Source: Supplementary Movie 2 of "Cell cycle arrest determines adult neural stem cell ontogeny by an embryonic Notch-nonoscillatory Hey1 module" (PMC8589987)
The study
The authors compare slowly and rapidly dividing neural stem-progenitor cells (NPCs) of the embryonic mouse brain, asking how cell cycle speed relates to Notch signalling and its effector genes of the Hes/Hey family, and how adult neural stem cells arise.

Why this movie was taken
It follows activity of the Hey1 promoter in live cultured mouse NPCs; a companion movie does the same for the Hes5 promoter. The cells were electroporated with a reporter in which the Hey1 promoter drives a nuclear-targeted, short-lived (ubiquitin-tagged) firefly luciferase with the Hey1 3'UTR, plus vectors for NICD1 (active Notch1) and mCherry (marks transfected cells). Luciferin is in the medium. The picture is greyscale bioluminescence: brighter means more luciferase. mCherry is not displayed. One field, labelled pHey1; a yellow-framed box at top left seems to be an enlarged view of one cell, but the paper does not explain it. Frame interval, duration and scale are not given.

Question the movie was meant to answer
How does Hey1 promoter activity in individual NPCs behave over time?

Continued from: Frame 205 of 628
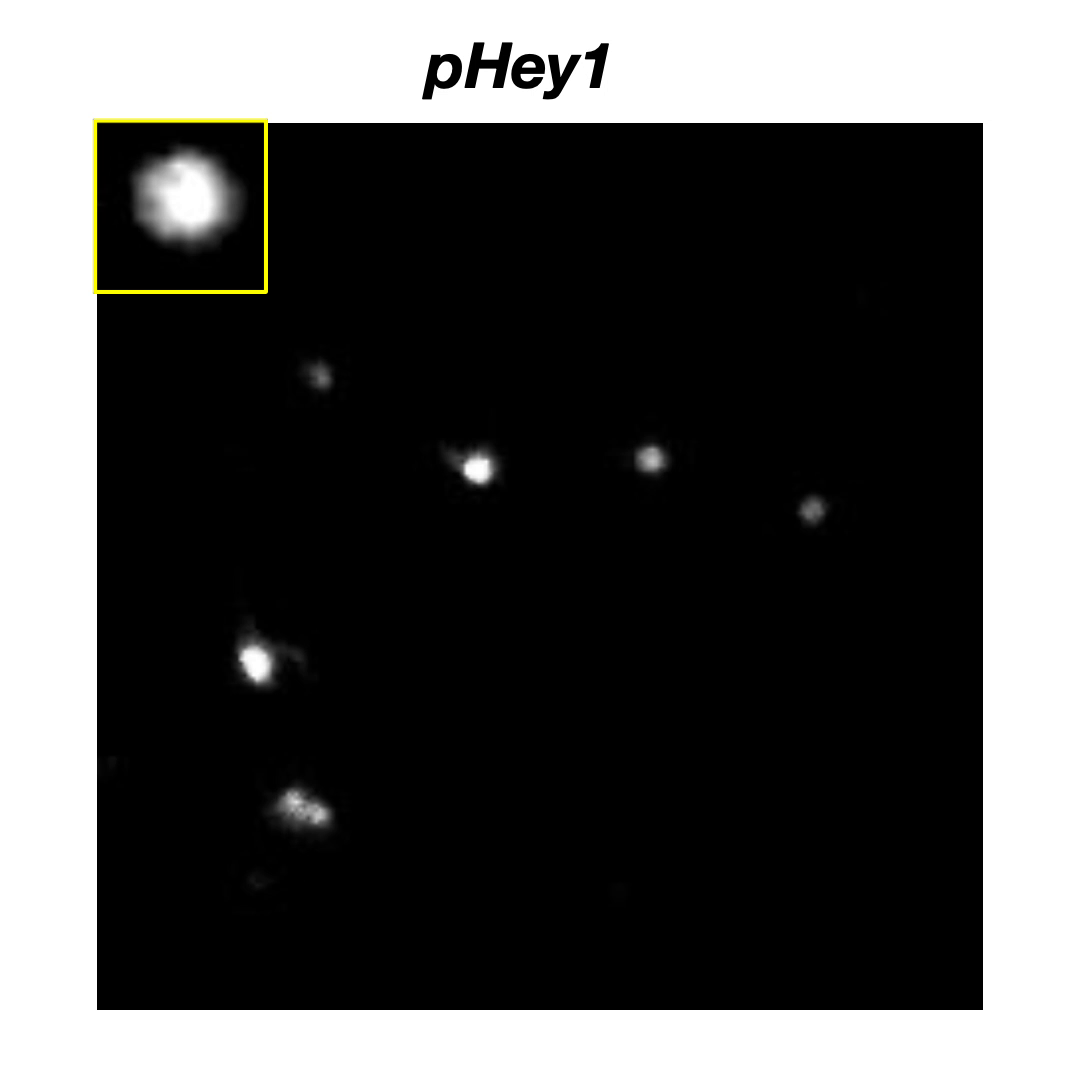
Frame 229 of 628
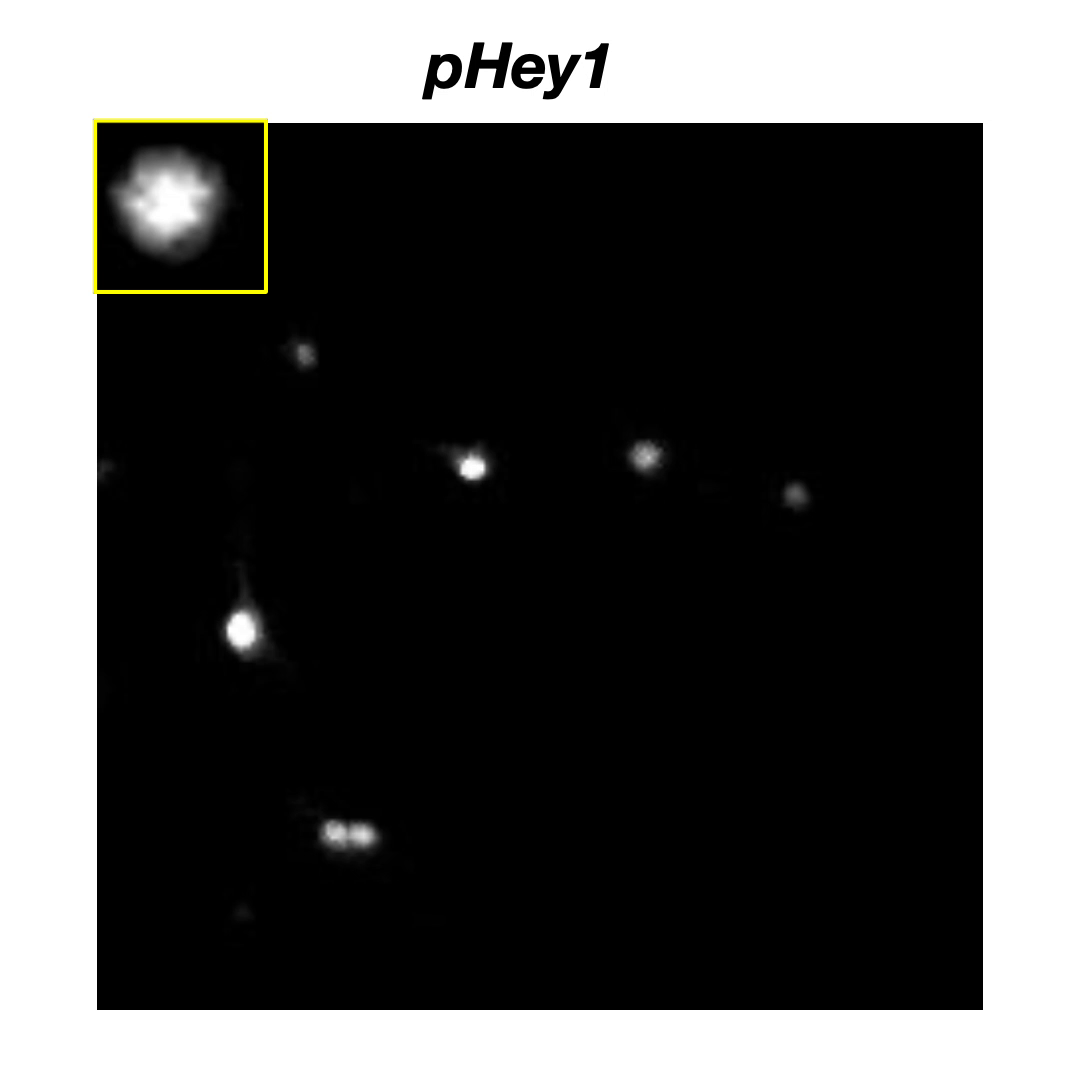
The two progenitors that met now stay joined and travel as a unit, moving away from the brightest cell mostly in the second half of the interval. Each resolves into a compact body of similar brightness. The newcomer now gives roughly four to five times the light of either faint cell before the meeting. The display hides the dimmest light and may exaggerate that ratio, but overlap is a weaker explanation now that the bodies are distinct, so higher Hey1 expression is plausible. Focus could contribute. Their shared movement suggests adhesion, probably through cadherins, though chance co-migration cannot be excluded.

The second-brightest cell hardly moves but loses nearly a fifth of its light while becoming smaller and more compact. Spreading cannot explain that, so its Hey1 expression is probably falling, though a smaller nucleus or focus could contribute.

The brightest cell becomes more polarised: its side process fades, while a long, thin process becomes visible ahead of the soma, which advances along that line. This fits a nucleus following a leading process, with Hey1 output still strong.

The dim cell below the inset turns back, flickering without a sustained change, and the outermost cell approaches its neighbour and dims by about a fifth. A very faint spot at the field's edge is probably a cell entering view.

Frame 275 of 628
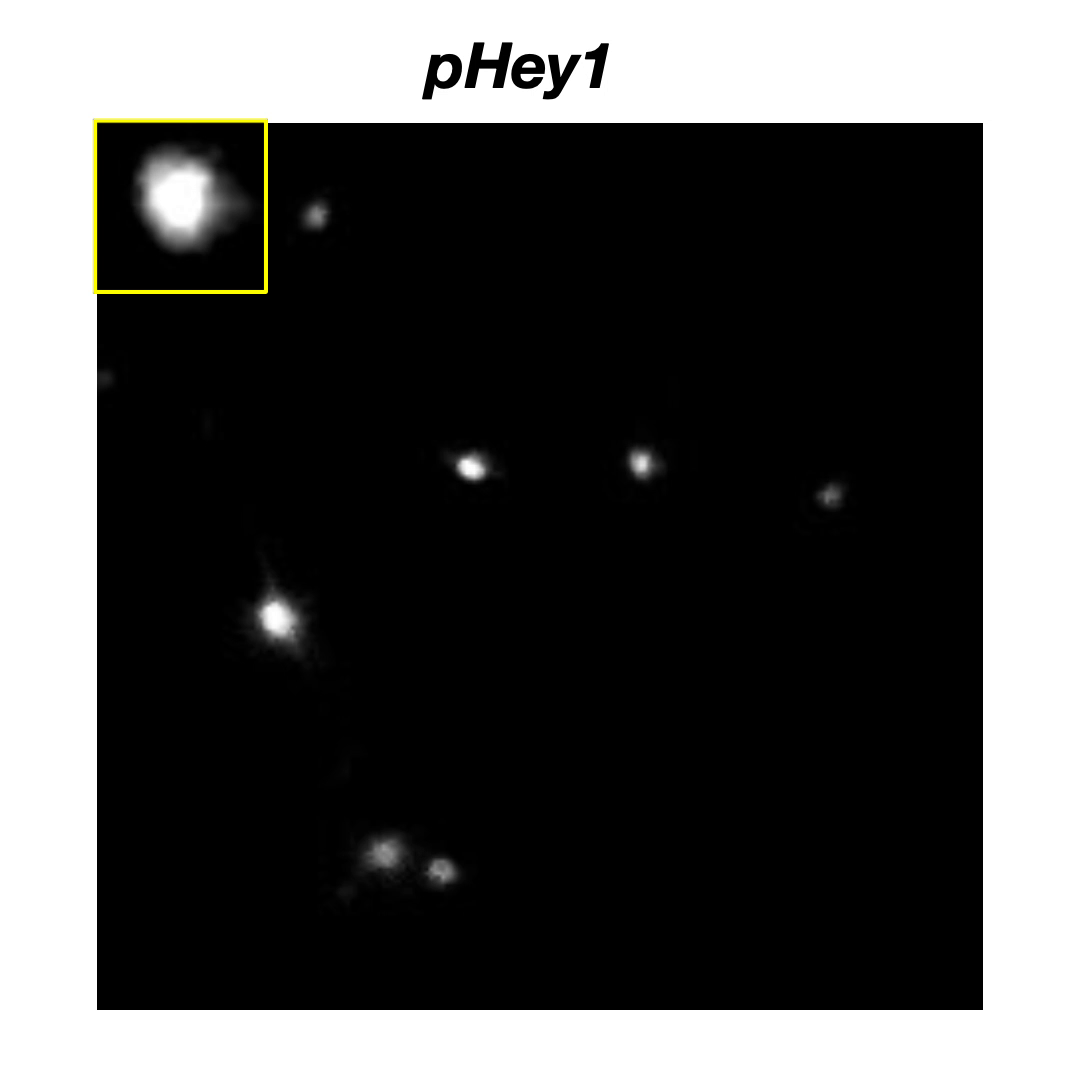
Hey1 output falls in two progenitors while they stay compact. The second-brightest cell loses about a sixth of its light and its saturated core halves. The leading member of the travelling pair, the former newcomer, moves ahead of its partner and loses over a quarter without spreading. Lower expression is plausible in both, although focus could contribute. If contact had raised Hey1 in the newcomer, a decline after separation would fit, but its light stays well above the earlier faint level.

The pair's contact was therefore transient, weakening my suggestion of stable cadherin adhesion. The lingering cell turns dim and diffuse, and partly recompacts as it follows, while its partner stays compact, which argues against a field-wide focus shift.

The inset enlarges the nearer of the two cells beyond the second-brightest, at higher contrast: its changing outline and brightness match. That cell begins broad and patchy and becomes compact with a brighter core from mid-interval. Its total light barely changes, so this is mainly compaction rather than a Hey1 rise.

The brightest cell keeps its leading process but abandons its advance and shifts sideways. A second faint process appears between it and the lingering cell, though which cell owns it is unclear.

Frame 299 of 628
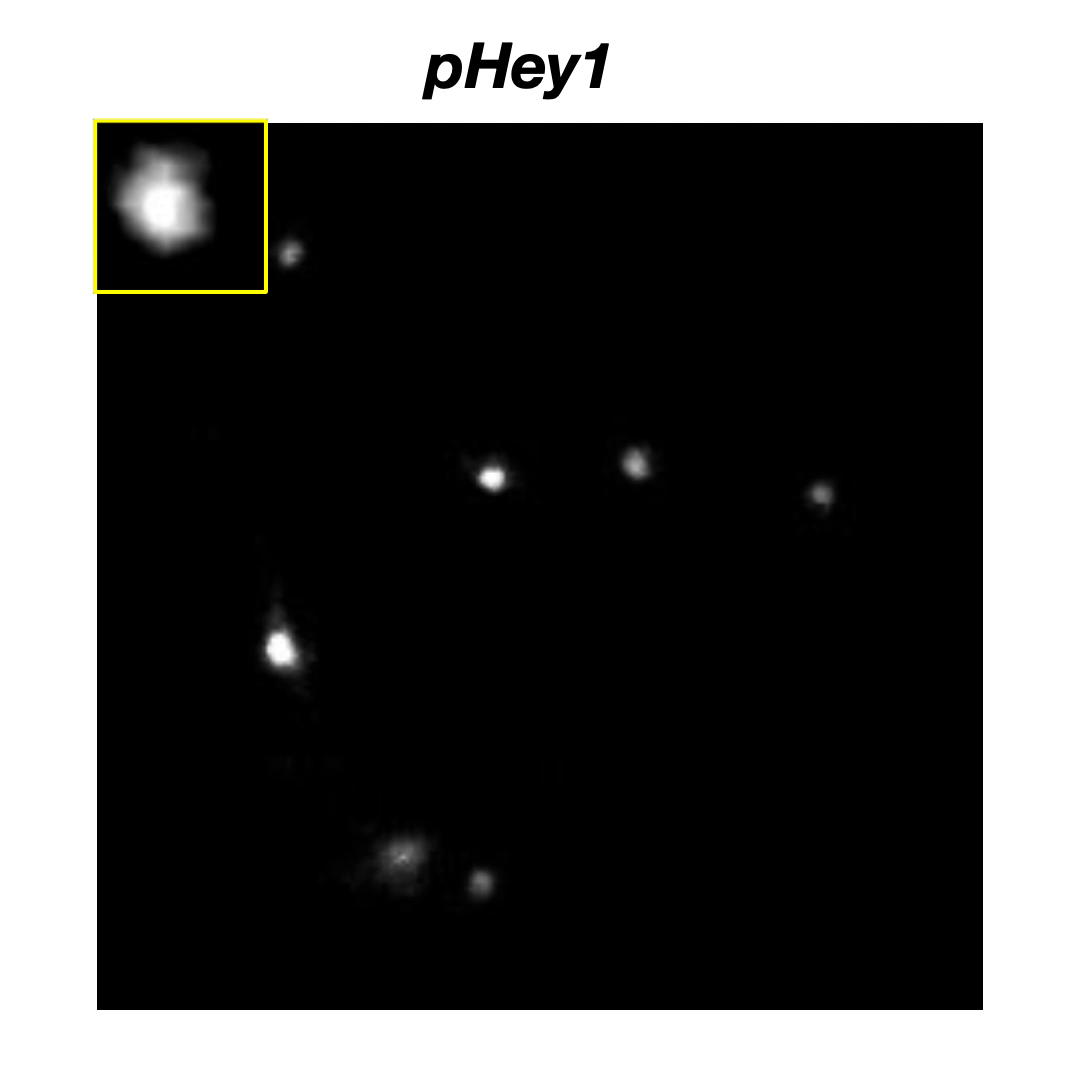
The clearest fall in Hey1 signal is now in the leading cell of the separated pair. It moves ahead, stays compact and loses about a third of its light, so spreading cannot explain the loss. Lower expression is plausible, and focus remains possible. Its lingering partner spreads and dims, then slightly recompacts.

The nearer cell beyond the second-brightest, enlarged in the inset, also declines. Its bright core persists through most of the interval, with some flicker, then is clearly smaller at the end. Its total light falls by about a seventh, so this is more than loss of shape. A small fall in Hey1 expression is likely; one dip is not an oscillation. The second-brightest cell moves toward this cell with output low but nearly level, while the outermost brightens slightly.

The brightest soma backs away from its upper process, which stays visible as a long taper, and moves toward the faint second process. That suggests the second process is its own, so the nucleus is probably shuttling along a bipolar axis. Its total light eases, though still strong. The dim cell beside the inset migrates steadily with little change in output. No shared pulse appears.

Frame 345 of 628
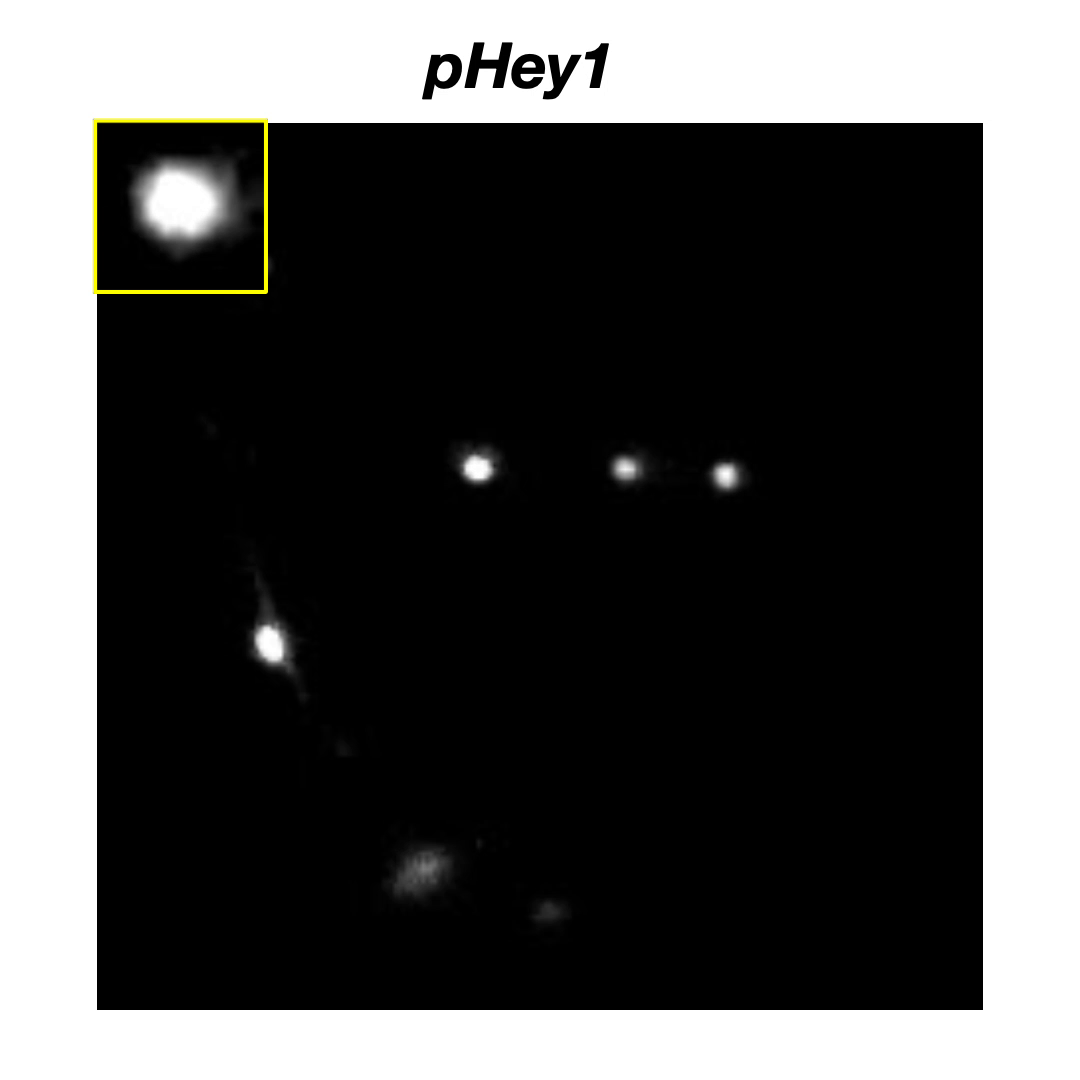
The outermost progenitor makes the strongest Hey1 gain so far. It stays almost still, moves quickly toward its neighbour, then slows, and its total light more than doubles. It does not shrink, so compaction cannot explain the gain and higher Hey1 expression is likely. Nearness to the neighbour could matter through ligand, but NICD1 already drives the pathway, and position may also change focus or light collection.

Two nearby cells rise as well. The nearer cell, enlarged in the inset, is patchy with a small core at first, then gains about a quarter in total light, mostly in the second half, while keeping a similar size. The second-brightest recovers by about two-fifths. A shared local influence is therefore possible. It does not extend to every cell: the leading cell of the separated pair loses about half its light as it migrates away, and the lingering cell stays diffuse with little change in total light.

The brightest cell now shows tapering processes on opposite sides of its soma, supporting ownership of the second process and movement of the nucleus along one bipolar axis. The dim cell reaches the inset's edge before vanishing, so it probably passed behind it rather than switching off.

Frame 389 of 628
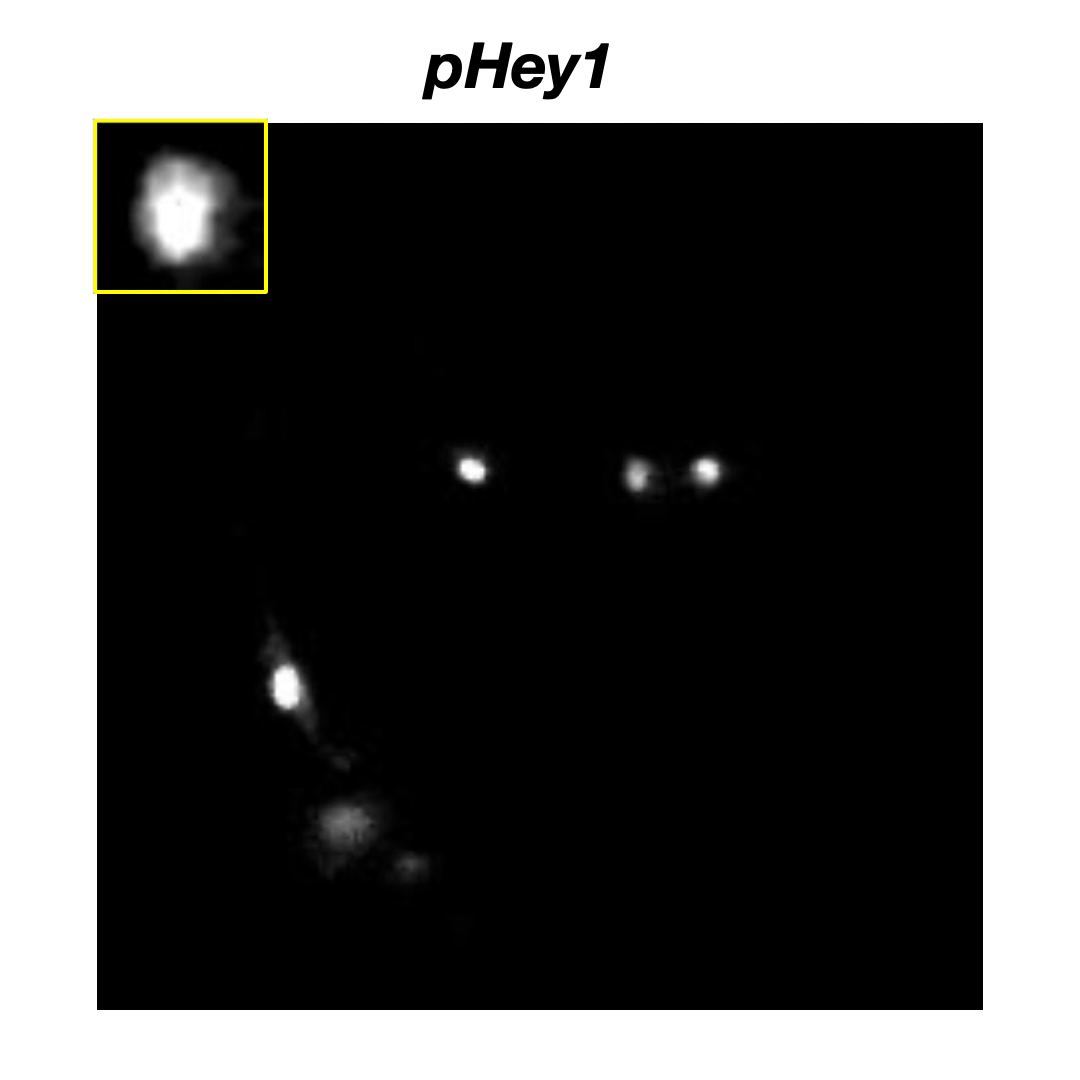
The outermost progenitor sustains its Hey1 gain. It quickly closes on its neighbour, then keeps a nearly constant separation, and its total light climbs a little further before levelling. The second-brightest cell gives back about a sixth of its recovery over the same period, so the cells that rose together no longer change together.

The nearer cell, enlarged in the inset, holds its gain; late on its bright core narrows as the cell elongates and its dim margin widens. Its total light ends close to where it began, so this is mainly a change of shape rather than a clear fall in Hey1 expression.

The leading cell of the separated pair turns back and closes much of the gap to its lingering partner. Both then travel toward the brightest cell's lower process and slow near it, still diffuse. This revives weak or intermittent adhesion as a possibility, though a shared substrate or cue could also draw them together.

The brightest soma first backs up slightly, then advances along that process, fastest at the end, as its upper process fades; its output stays strong. A faint spot briefly visible at the inset's edge supports the dim cell having passed behind it.

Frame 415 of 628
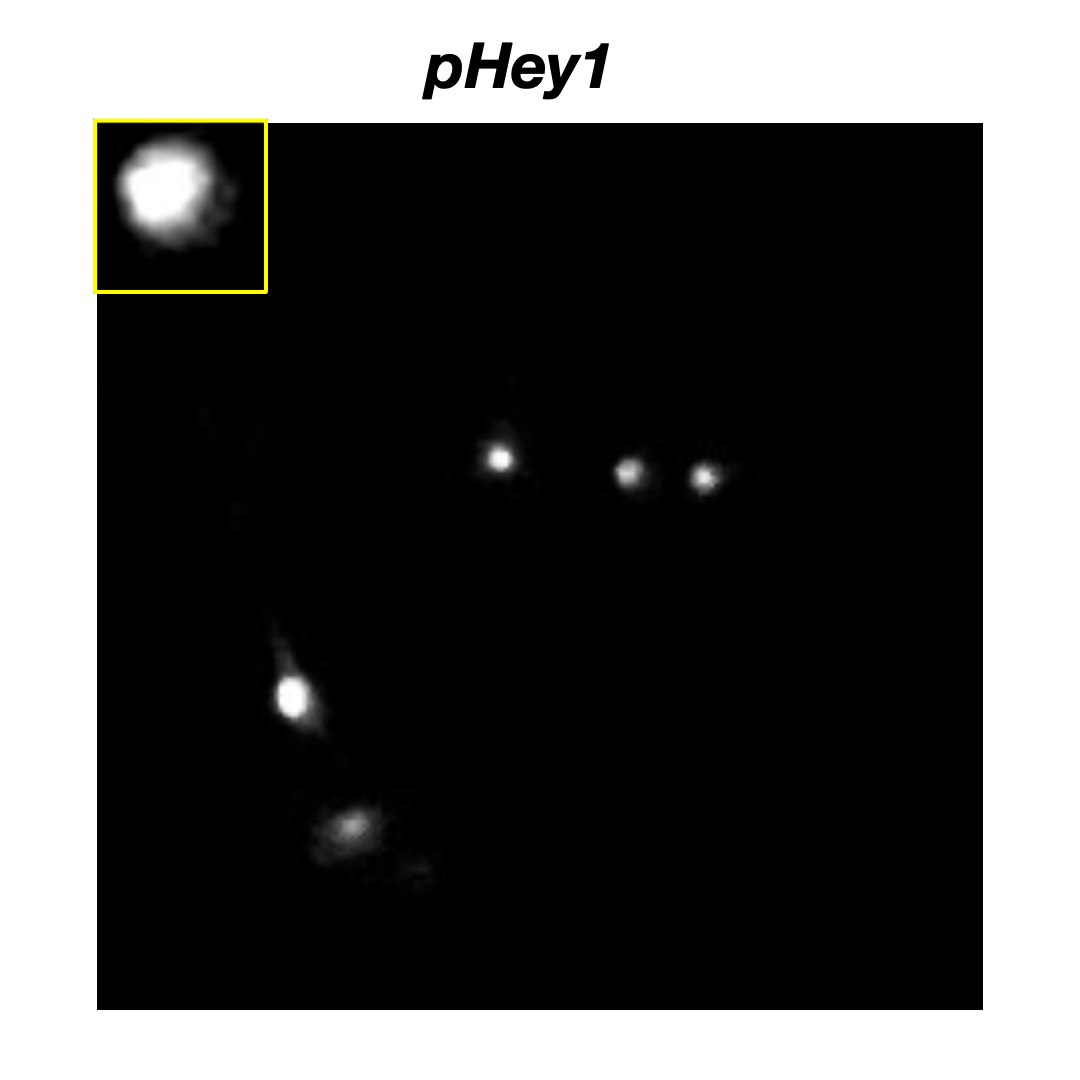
The progenitor enlarged in the inset reshapes without a clear change in Hey1 output. Its core first becomes patchy and less intense, then expands through the second half as the cell rounds up and its diffuse margin recedes. Its total light stays nearly level throughout, so the core's loss and recovery mainly show reporter spreading and concentrating within the soma. This fits sustained expression.

The outermost cell, in contrast, starts to lose its earlier gain, falling by about an eighth while staying compact. Lower expression is plausible there. The second-brightest cell sits still, then advances steadily toward the inset cell, which creeps the other way. The mover ends slightly smaller with almost unchanged total light, so reshaping explains it well. The brightest soma advances briefly along its lower process, then stalls while its output stays strong.

In the pair below, the larger cell compacts and brightens, then spreads again at the end, while its smaller companion becomes almost undetectable. Neither stays in contact with the brightest soma, and there is no shared Hey1 pulse across the cells.

